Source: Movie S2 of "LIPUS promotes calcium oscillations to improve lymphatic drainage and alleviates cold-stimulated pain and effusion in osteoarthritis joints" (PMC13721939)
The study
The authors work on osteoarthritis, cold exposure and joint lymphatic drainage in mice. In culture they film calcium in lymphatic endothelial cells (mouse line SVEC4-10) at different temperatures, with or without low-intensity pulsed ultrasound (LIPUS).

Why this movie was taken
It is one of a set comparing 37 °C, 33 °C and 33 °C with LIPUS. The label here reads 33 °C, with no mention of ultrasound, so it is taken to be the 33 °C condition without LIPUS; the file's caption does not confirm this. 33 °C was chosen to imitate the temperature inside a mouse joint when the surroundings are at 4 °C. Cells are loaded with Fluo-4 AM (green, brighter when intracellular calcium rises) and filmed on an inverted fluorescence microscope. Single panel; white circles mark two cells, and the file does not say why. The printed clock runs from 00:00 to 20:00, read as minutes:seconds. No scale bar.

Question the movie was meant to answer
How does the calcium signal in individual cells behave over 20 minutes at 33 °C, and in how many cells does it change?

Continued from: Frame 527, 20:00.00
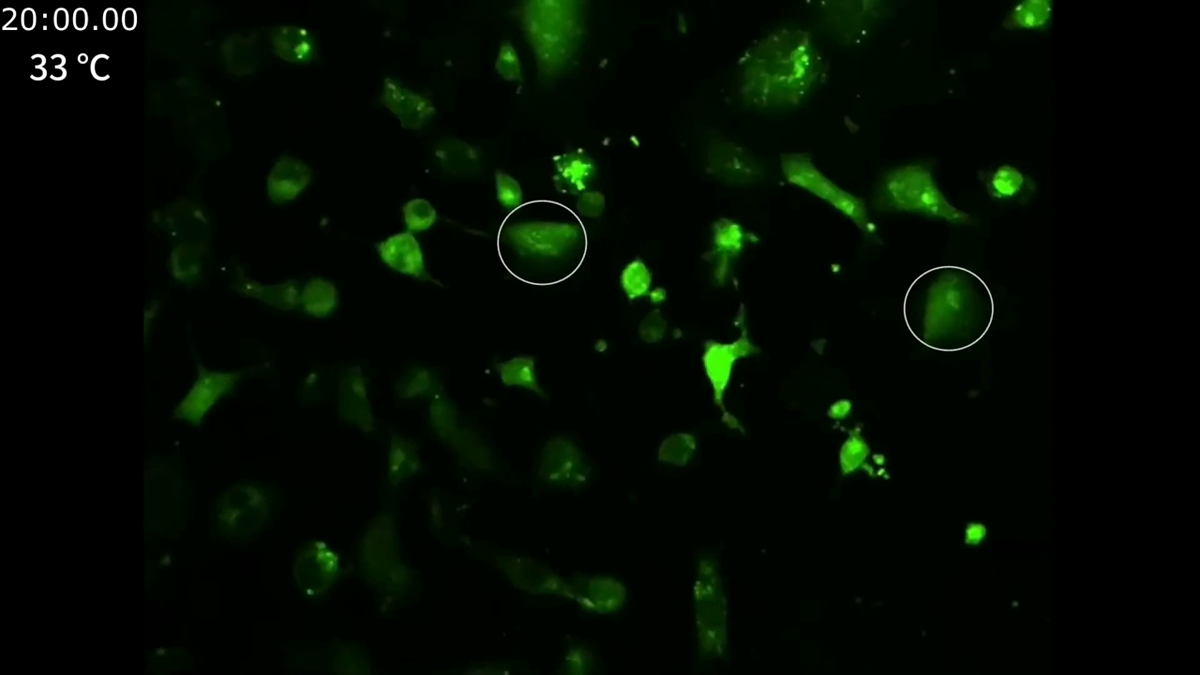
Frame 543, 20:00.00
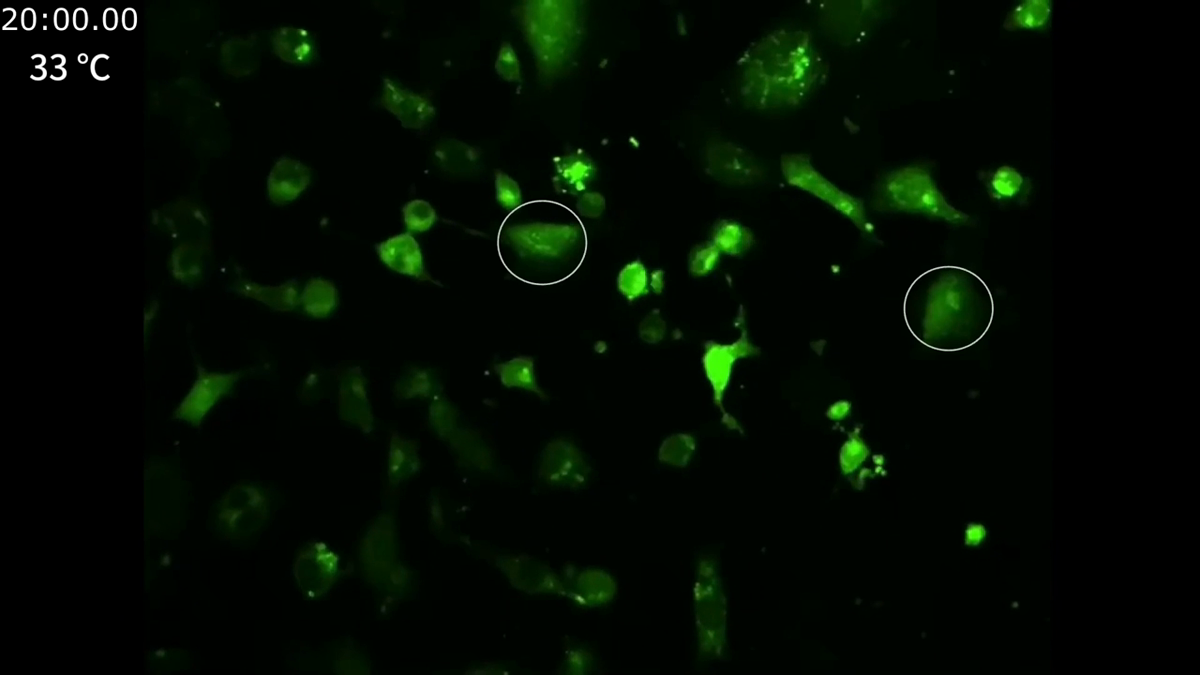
The lower tethered pair is drawing together: its rounded cell moves about a quarter of its diameter toward its partner, along the thin process joining them, while nearby cells stay put. Tension in the tether, probably from actomyosin, could pull in a weakly anchored cell, and partial loss of adhesion would look the same. Neither partner flares in Fluo-4. This is the same early approach seen between 01:36 and 02:24, and it is the start of the movement that leaves the pair compact late in the recording.

The rest again is replayed early footage. The bright cell above the branched one keeps its forked tail, then abruptly shows a compact bright lobe against its head. The small body nearby reshapes, and the fragmenting-looking cell gains a dim lobe at its lower edge, the combination described up to 02:24. These count as the same events, not new ones. Both circled cells hold their Fluo-4 level here, because their dimming mostly came later.

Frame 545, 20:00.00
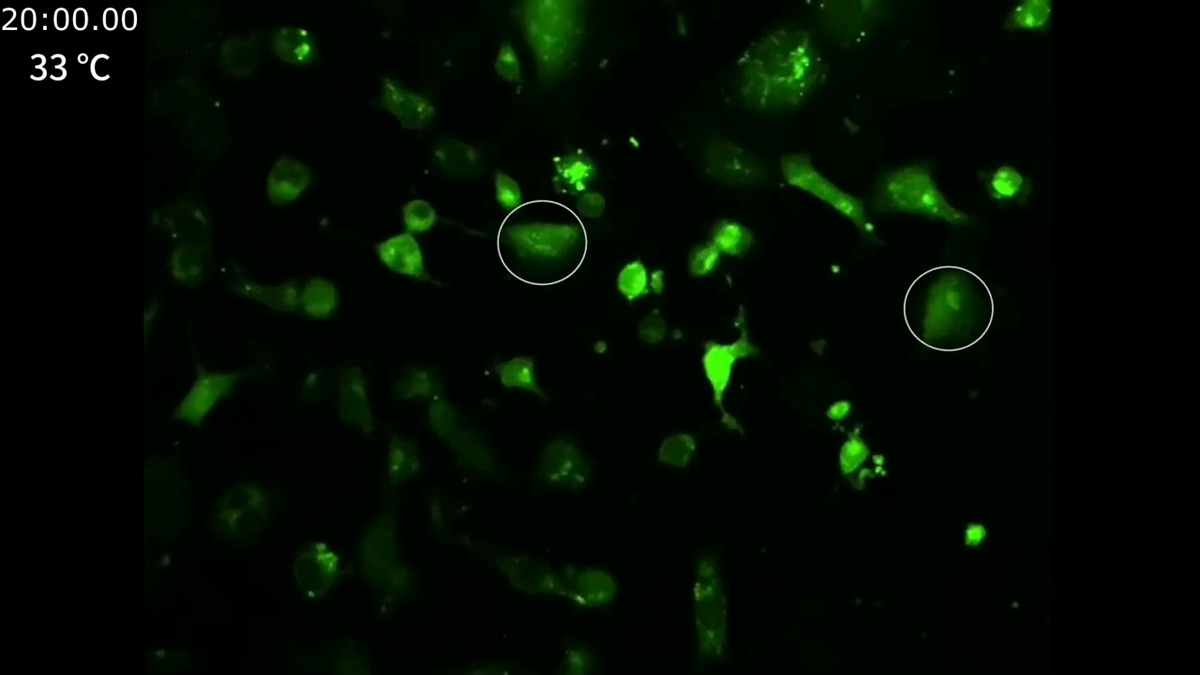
The cells show no change in Fluo-4 or shape over this interval, and the stillness is again a held image rather than cells at rest. The bright cell above the branched one keeps exactly the same compact lobe, the small free body keeps its tilt, and the lower tethered pair stops drawing together, all at once and under a clock still reading 20:00. The bleb cycle and the tether pull are separate processes, so they are unlikely to halt together.

This adds no evidence of calcium quiet, and it does not show that the tethered pair reached a balance between tension and adhesion. The conclusion at 33 °C is unchanged: neither circled cell shows a large whole-cell calcium transient, both dim slowly for reasons Fluo-4 alone cannot separate, one dim spread cell gives two small rises, and a few weakly attached cells remodel without a visible calcium spike.

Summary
Lymphatic endothelial cells set cytosolic calcium by balancing entry and ER release against SERCA and plasma-membrane extrusion. Here, in sparse SVEC4-10 cells labelled 33 °C, no intact cell showed a large whole-cell Fluo-4 transient and no wave crossed touching cells. One dim spread cell, the middle of a chain of three, gave two small rises: about 18% for half a minute from 09:44, and about 25% from 15:20, fading over several minutes. The circled cells slowly dimmed by 22 to 24%. Of 43 cell regions measured, 15 dimmed by more than 10% and six brightened, two of them because cells moved. Bleaching alone would not be this uneven, so focus, shape, dye loss or falling calcium probably contribute.

Shape changed more than signal. The bright cell above the branched one repeatedly extended and withdrew lobes, with large ones near 09:52, 14:08 and 17:12 and a nearly round body at 08:32 and after the clock reached 20:00. Cortical actomyosin probably drives this. The rounded cell of the lower tethered pair was drawn against its partner, mostly by 05:44, and the branched cell's lower process thinned and looked separate by 11:04.

The first 80 seconds are one held image, and most of the footage after the clock stops replays the opening, so neither counts as observation.

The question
The movie answers partly. Individual cells keep a low-activity calcium signal. One cell shows clear, small, repeated rises; the circled cell on the sparse side gives at most a 4 to 5% rise at 12:16, and the upper cell of the chain brightens only as it reshapes. New images come about every 14 seconds, and the brightest cells are partly saturated, so brief or local signals could be missed. In the paper's movie labelled 37 °C, one circled cell brightens strongly and returns three times within the first five minutes, so a large transient is easy to see in this kind of recording. That contrast fits lower activity at 33 °C, but single fields cannot establish a temperature effect, and the label alone does not prove that ultrasound was absent.

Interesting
1. One dim cell gives two small rises that its lower neighbour does not share. Repetition favours calcium signalling over flicker; thickening is the main alternative. I am fairly sure of the brightness change, less sure of its cause. Faster imaging with a ratiometric or genetically encoded sensor, and blockers of store release and store-operated entry, would test it. In human dermal lymphatic endothelium, shear-evoked rises use both sources (PMC4385995).

2. One poorly attached cell blebs repeatedly without a visible calcium spike. In a colon carcinoma line, calcium rises locally in expanding blebs (PMC7817837), which these slow images could miss; typical blebs expand in 10 to 30 seconds and retract in 1 to 2 minutes (PMC4632591), so the minute-long outflow here is slow. I am confident of the reshaping, less so of blebbing. Membrane and actin labels, a ROCK or myosin inhibitor, and a death marker would help.

3. Cells slowly retract: the tethered pair closes and the branched cell's process thins to a remnant. In a vessel, such retraction could open junctions, but these cells are sparse. I am sure of the movement, not its cause. Comparing spread area at 37 °C and 33 °C, in sparse and confluent cultures, would separate cooling from poor attachment.

4. A small rod-shaped body near the top brightens up to fivefold and fades at least three times without leaving its place. A fragment rolling or changing focus is likeliest. It should be excluded from any automated count of responding cells.

